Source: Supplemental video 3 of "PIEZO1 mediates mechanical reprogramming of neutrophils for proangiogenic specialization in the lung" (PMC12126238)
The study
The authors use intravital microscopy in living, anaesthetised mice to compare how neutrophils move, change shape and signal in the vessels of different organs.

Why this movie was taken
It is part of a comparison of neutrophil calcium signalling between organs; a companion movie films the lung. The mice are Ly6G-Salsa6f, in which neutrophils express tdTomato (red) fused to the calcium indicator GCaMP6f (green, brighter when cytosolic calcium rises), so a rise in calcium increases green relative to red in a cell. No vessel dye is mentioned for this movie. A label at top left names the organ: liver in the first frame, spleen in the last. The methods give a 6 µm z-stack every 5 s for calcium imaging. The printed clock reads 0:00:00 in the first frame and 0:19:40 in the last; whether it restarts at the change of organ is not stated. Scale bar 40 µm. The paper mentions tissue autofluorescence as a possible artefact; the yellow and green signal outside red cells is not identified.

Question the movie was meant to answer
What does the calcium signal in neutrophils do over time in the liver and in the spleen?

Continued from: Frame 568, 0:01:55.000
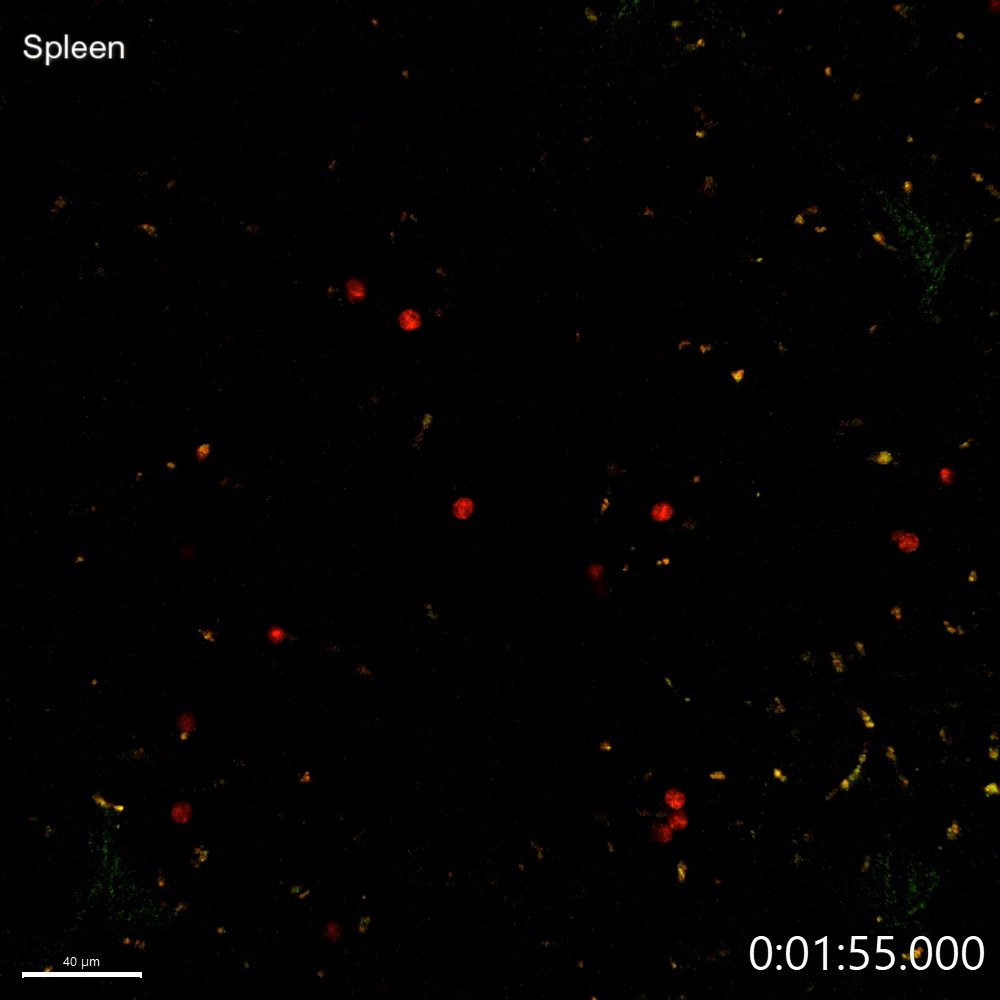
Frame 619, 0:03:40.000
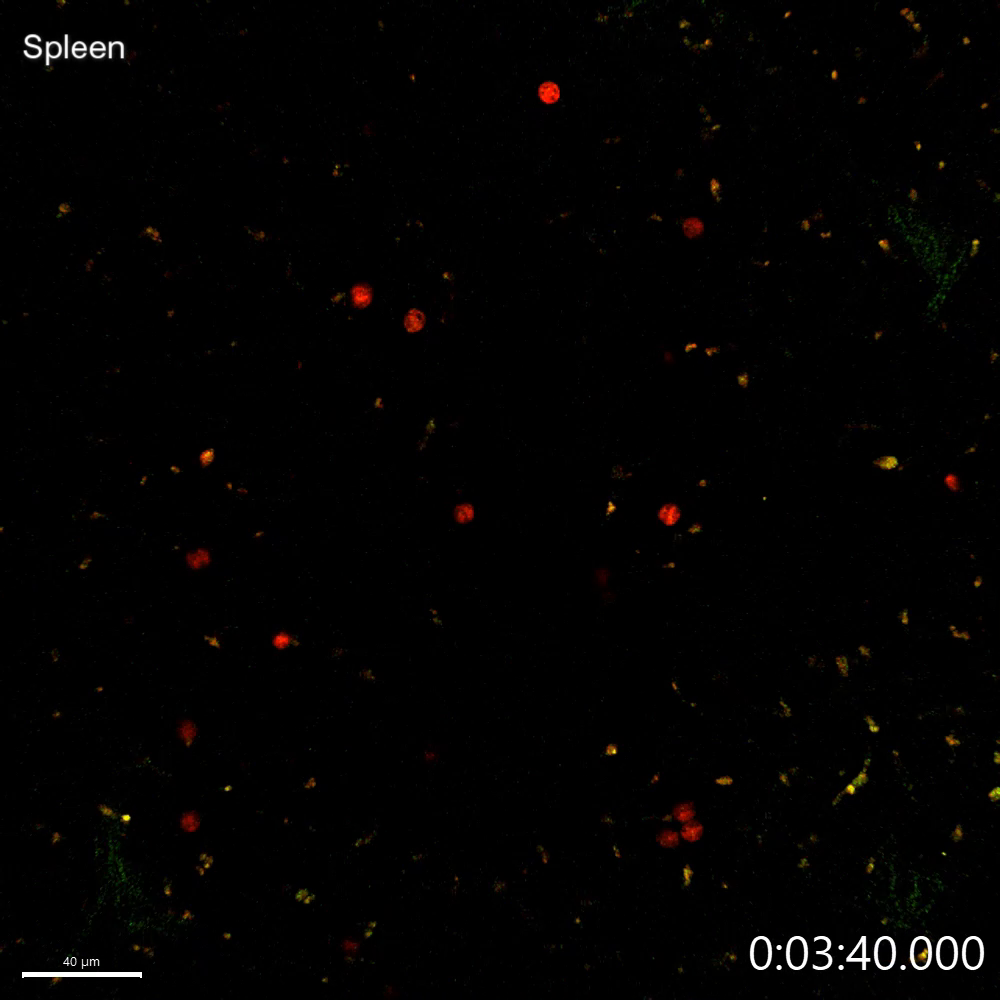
The splenic neutrophils remain mostly retained, with a slow exchange at the margins. After allowing for another tissue drift of about 2 µm, most residents shift less than 3 µm in 105 s and stay round, as if lodged or loosely adherent rather than migrating. Retention is reversible: the right-hand resident holds through 2:30 and is gone by 2:45. A neutrophil occupies an upper-right site from 2:45 onward, and a bright one near the top arrives at about 3:10 and is still present at 3:40, while another at the lower edge is seen only at 2:45, probably in flow. The trio opens into a triangle but stays in contact, so its members rearrange without dispersing.

Dark patches inside several cells are probably lobed nuclei, since Salsa6f is excluded from the nucleus [PMC5747524], which supports their identity as neutrophils.

Arrivals and residents alike stay tdTomato-dominated, including the trio cell that had its transient, so that signal was isolated. Some residents dim while one at left brightens, without a clear GCaMP6f gain, suggesting bleaching and depth changes rather than signalling.

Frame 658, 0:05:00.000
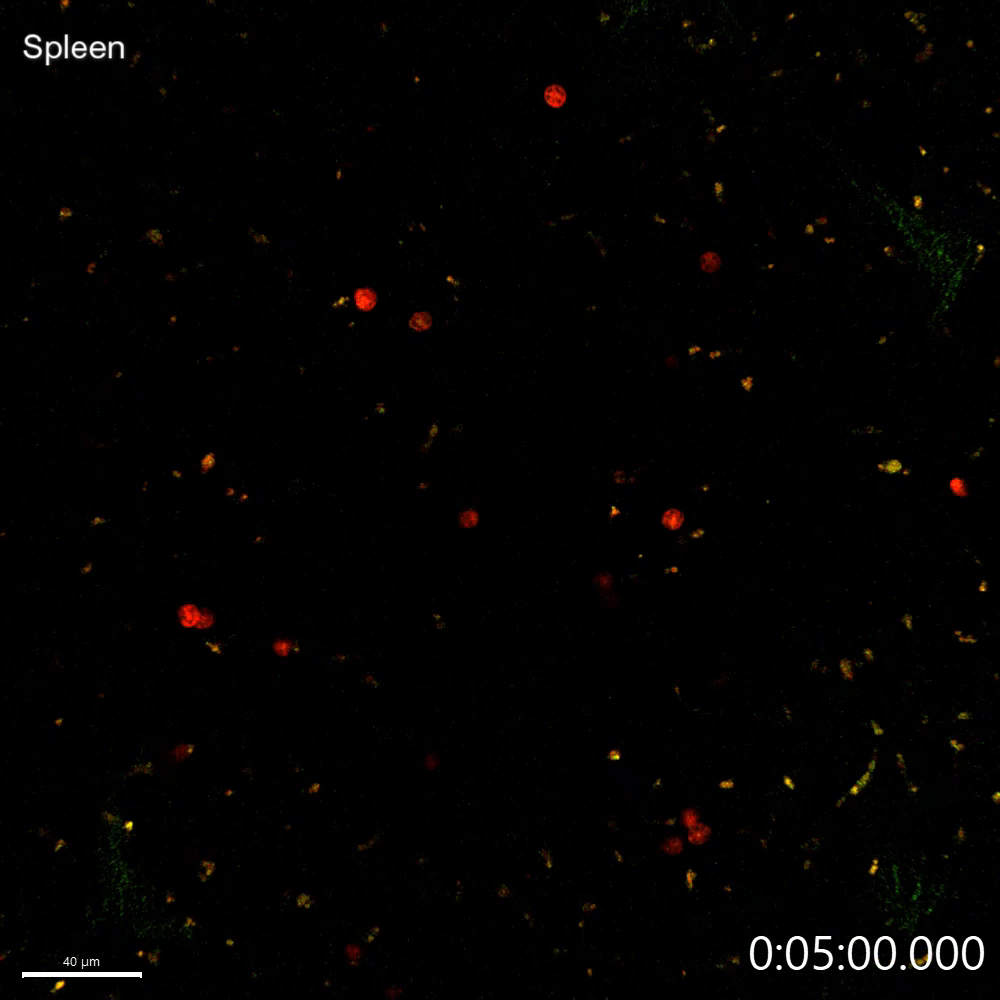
The spleen is exchanging neutrophils by fast steps and rapid transit around a largely stationary population, so exchange is not confined to slow turnover at the margins. At left, a dim resident fades and is gone by 4:45. A bright cell beside it at 4:35 is probably the one about 13 µm away 10 s later, too fast for ordinary crawling and suggesting transport by flow. By 5:00 two neutrophils touch there, perhaps sharing a narrow passage. The upper-right cell moves about 8 µm in 10 s, then creeps only a few micrometres in 70 s, as if released and caught again. A streaked tdTomato profile at 4:10 is probably a neutrophil carried in fast blood flow.

These cells remain tdTomato-dominated before, during and after moving, so displacement shows no clear calcium rise. One upper-left resident looks slightly richer in GCaMP6f as its tdTomato dims, too small a change to call signalling. The lower-left neutrophil fades without gaining GCaMP6f, consistent with leaving the focal stack.

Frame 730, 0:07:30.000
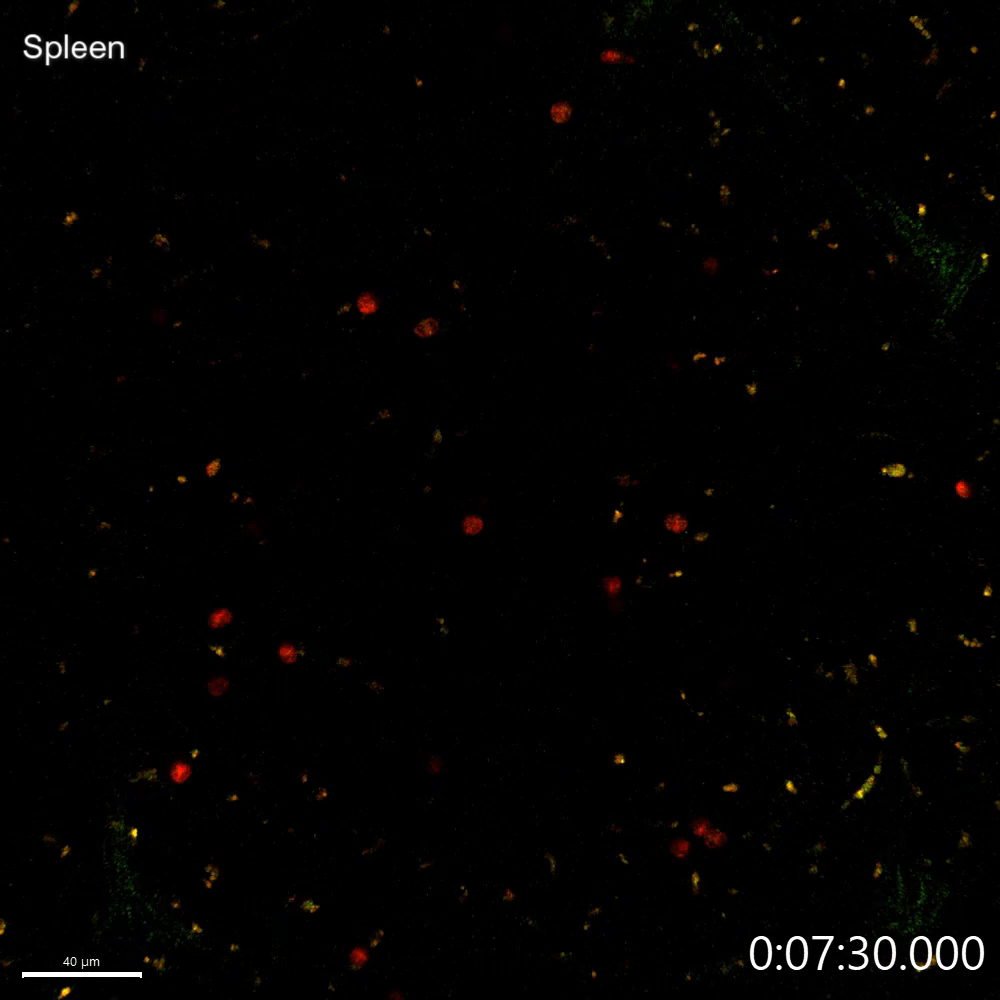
The spleen keeps most of its neutrophils near their sites while a few crawl slowly, so retention here is not complete immobility. After about 2 µm of tissue drift is allowed for, the lower-left cell creeps roughly 5 µm away from a fixed autofluorescent spot over 150 s, and the top cell shifts about 4 µm, slow enough for crawling. The touching pair at left separates: by 5:10 one member lies about 14 µm from the other, and by 5:25 about 18 µm, dimmer than before. The shift fits a partner released from the contact and caught again nearby, and both cells then linger to 7:30. A stretched profile near the top, first faint at about 7:20 and clear at 7:30, may be a cell in transit.

The lower-left neutrophil regains tdTomato without a clear GCaMP6f gain, supporting focal movement as the cause of its earlier fading. The upper-left resident becomes oval and keeps its slightly GCaMP6f-rich tint. Its ratio creeps up only as its tdTomato fades, so this is more likely background than a sustained calcium elevation. Other residents and crawlers remain tdTomato-dominated, so neither behaviour needs obvious high calcium.

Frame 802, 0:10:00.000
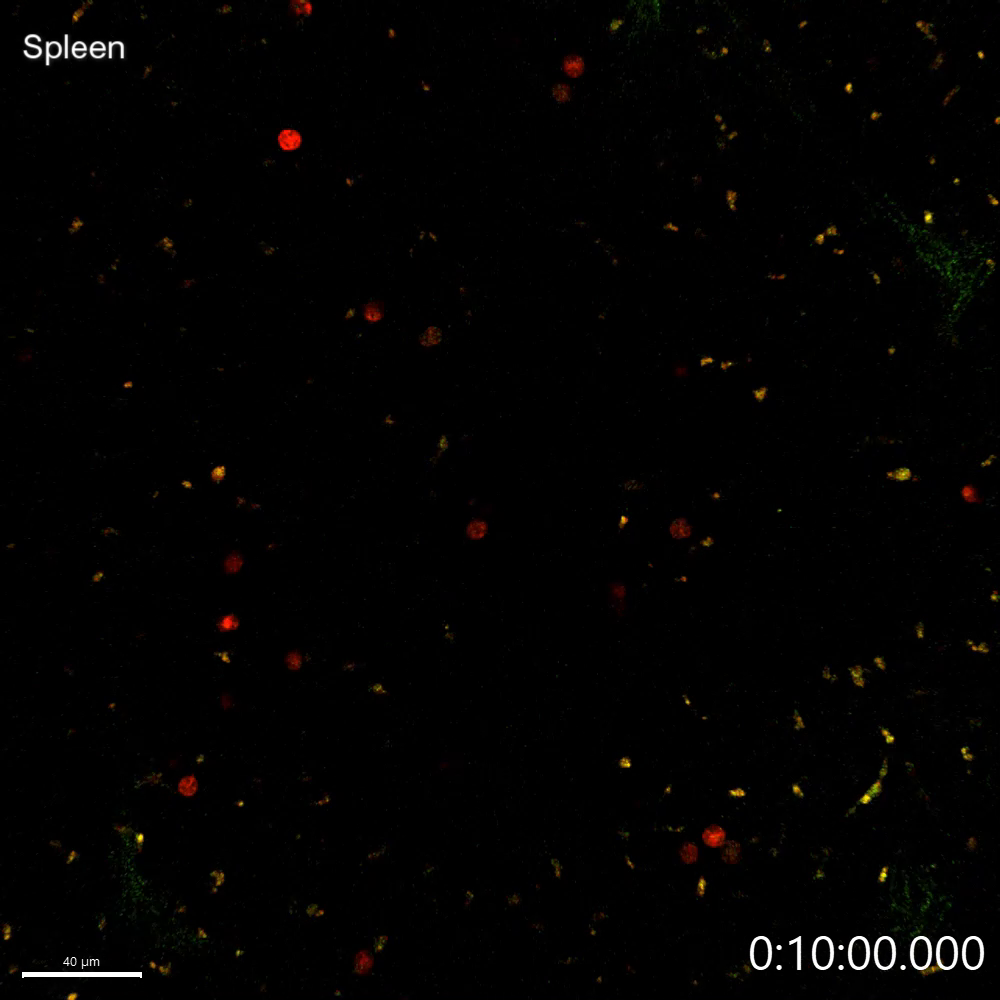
Some splenic neutrophils switch from lingering to crawling and back, while most residents stay lodged. The stretched profile near the top, which I suggested might be in transit, instead rounds up by 7:55 and shifts roughly 14 µm relative to the tissue by 8:45, about crawling speed. It then stops. The nearby resident moves some 9 µm toward it, leaving the two about 10 µm apart, centre to centre. A shared channel or mutual attraction could explain this; one encounter cannot tell.

At far left, a neutrophil brightens gradually in tdTomato, probably rising into the imaged depth, then becomes elongated by 9:10 and shifts about 4 µm before leaving by 9:35, as if polarizing before release. A bright round neutrophil appears about 60 µm away at 10:00, but identity cannot be established.

None of these cells gains GCaMP6f clearly while crawling, stopping or stretching. The upper-left resident keeps its faint tint but dims, still unconvincing as signalling.

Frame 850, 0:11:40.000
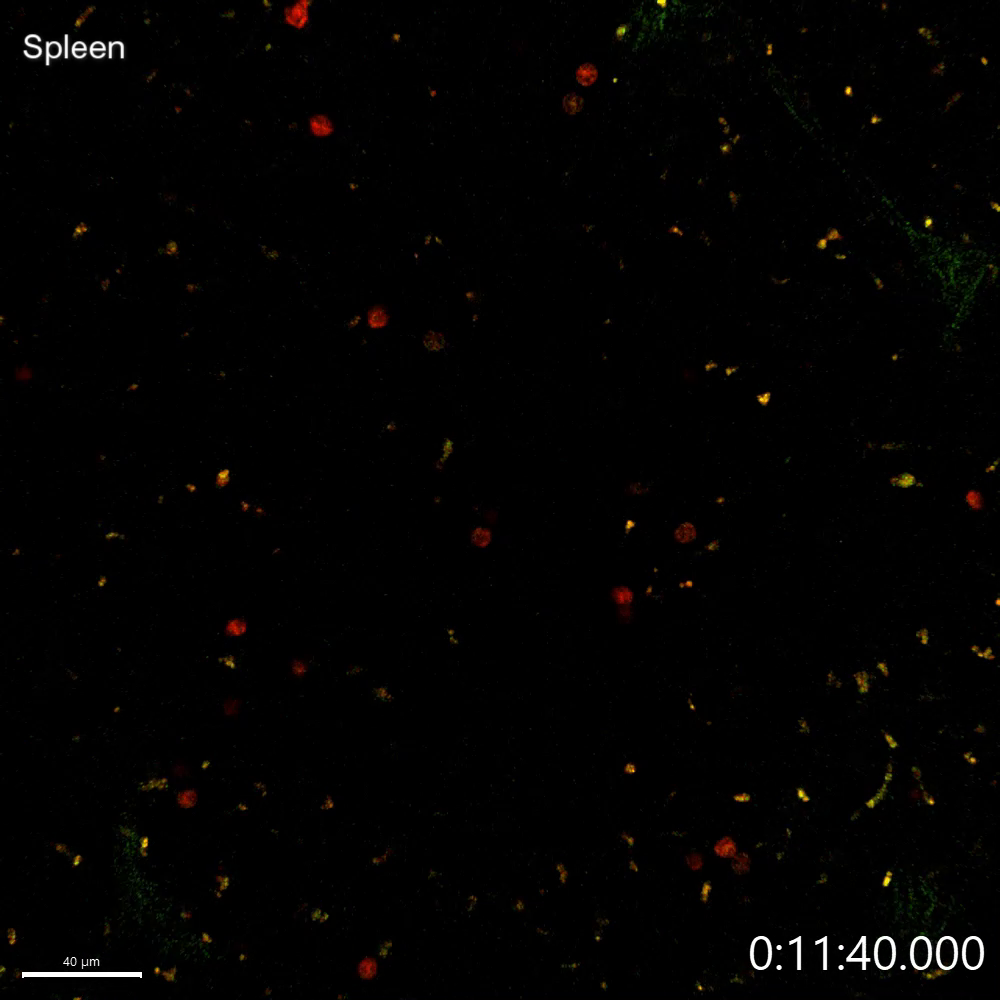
A neutrophil at the top edge of the spleen field fires a brief double calcium signal. Through 10:55 it is rounded and tdTomato-dominated. At 11:00 its GCaMP6f rises about fourfold across the whole cell, falls by half at 11:05, rises again at 11:10 and is back to baseline by 11:15, while its tdTomato changes little and other neutrophils do not brighten in GCaMP6f. By 11:15 to 11:25 it has pushed out a tongue, so the signal comes just before or with a shape change. A causal link is only a guess, and the cell is partly cut by the edge of view.

Elsewhere neutrophils are released and recaptured around a lodged majority without such a rise. At left, a dim resident brightens in tdTomato between 10:00 and 10:50, stays through 11:20, then is gone 20 s later while its close neighbour remains. The bright newcomer near the top moves about 6 µm in 15 s, then creeps a similar distance over 85 s, consistent with slowing to a crawl after arrival.

The pair near the top stays about 10 µm apart, both shifting about 3 µm the same way, which fits a shared channel but could be local tissue deformation. The upper-left resident only fades further, so its faint tint is uninterpretable.

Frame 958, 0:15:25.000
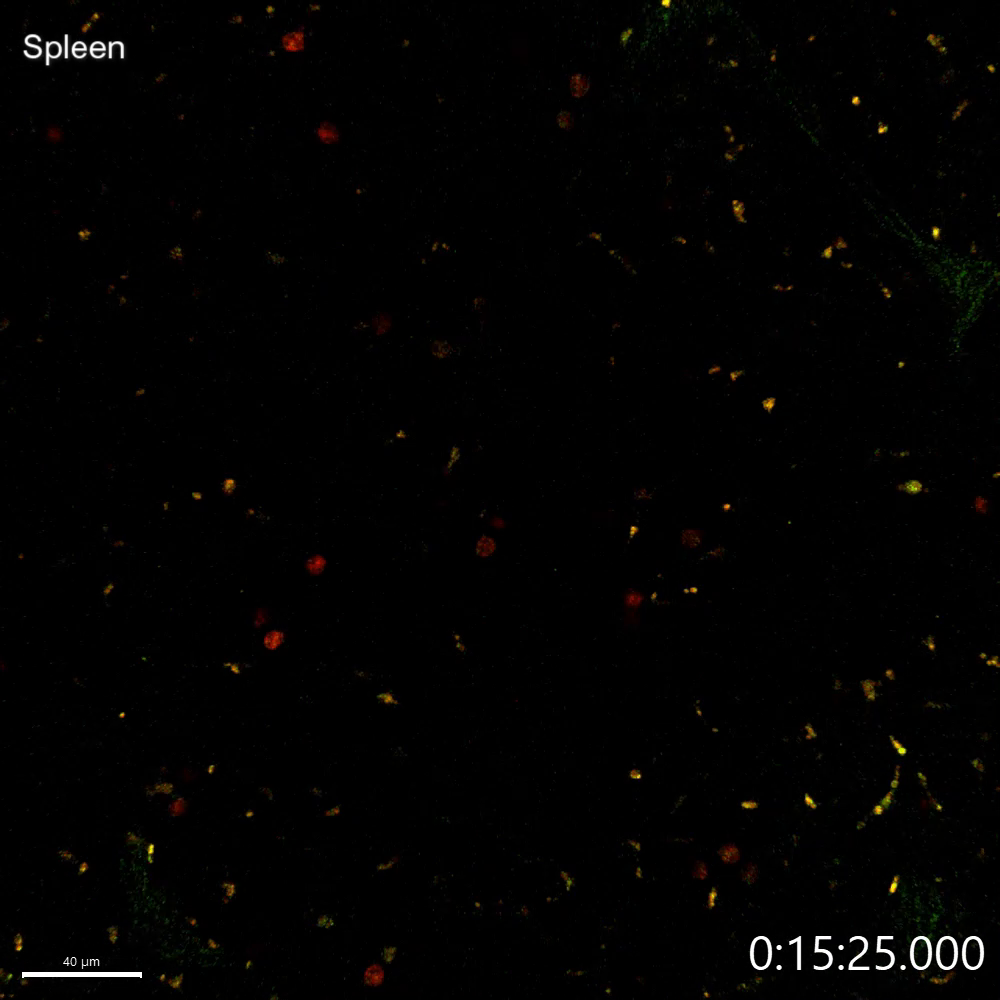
A minority of splenic neutrophils crawl in short bursts while the majority stay lodged, and none shows a clear calcium rise. At left, the resident is still through 12:55, then stretches and lies about 8 µm away by 13:35 before slowing and rounding up again. Its dimmer neighbour shifts the same way, as if both follow one passage. A bright neutrophil arrives beside them by 13:05, moves roughly 7 µm between 14:10 and 14:50, then nearly stops, consistent with capture and brief crawling. The top-edge cell, which had the calcium signal at 11:00, creeps about 8 µm over the whole interval with changing protrusions and a low ratio throughout, so ongoing crawling does not need repeated spikes.

The pair near the top again moves together, about 5 µm, while a nearby autofluorescent spot follows only the roughly 3 µm tissue drift. That favours a shared channel over local deformation.

The left group's third cell fades and is gone by 14:50, and a neutrophil seen only then at the left edge was probably passing through. Several residents dim without gaining GCaMP6f, while fixed autofluorescent spots keep their brightness and newcomers arrive bright. That suggests bleaching of cells that have stayed, along with depth changes.

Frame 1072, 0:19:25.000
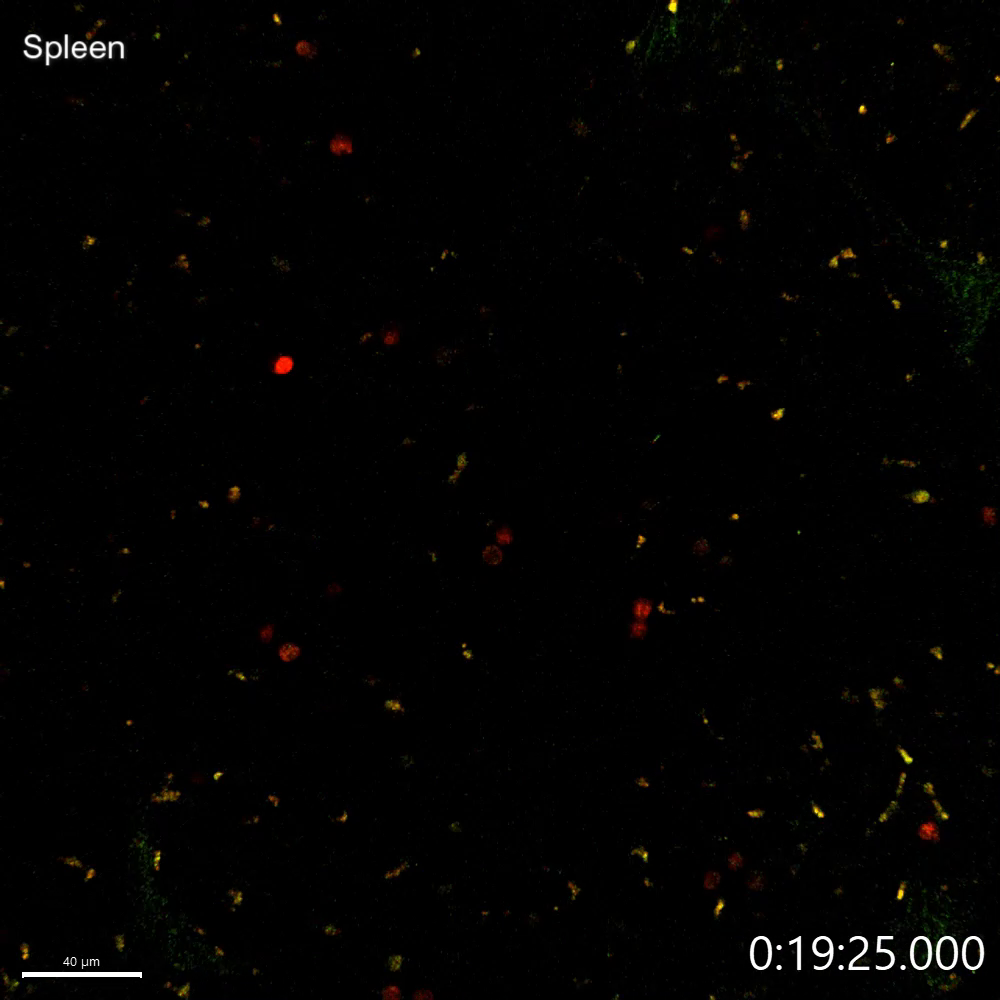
The spleen keeps exchanging neutrophils around a lodged majority, and no lodged cell shows a clear calcium rise. The lower-left resident stays round, shifts about 5 µm at 16:10 and is gone by 16:35. Its tdTomato rises only slightly beforehand, so it adds little to the idea that cells change depth before release. The bright cell that joined the left group in the previous interval creeps about 7 µm relative to the tissue over 240 s while dimming, through bleaching or by crawling out of the imaged depth.

Retention is renewed elsewhere. A neutrophil beside autofluorescent strands at lower right holds from 16:05 to 19:25, and partners of two central residents brighten into close pairs. The lower-right trio moves only with the tissue, consistent with stable lodging.

A small rod, about 6 µm long and equally bright in both channels, appears for a single sample at 18:05. It may be autofluorescent debris in flow or a calcium-high neutrophil, and one sample cannot decide. An exceptionally bright, compact neutrophil appears at left only at 19:25. Its signal is almost purely tdTomato, so its brightness may reflect depth, reporter content or lack of bleaching, not calcium. The pair near the top fades; its faint orange remnant cannot be separated from autofluorescence.

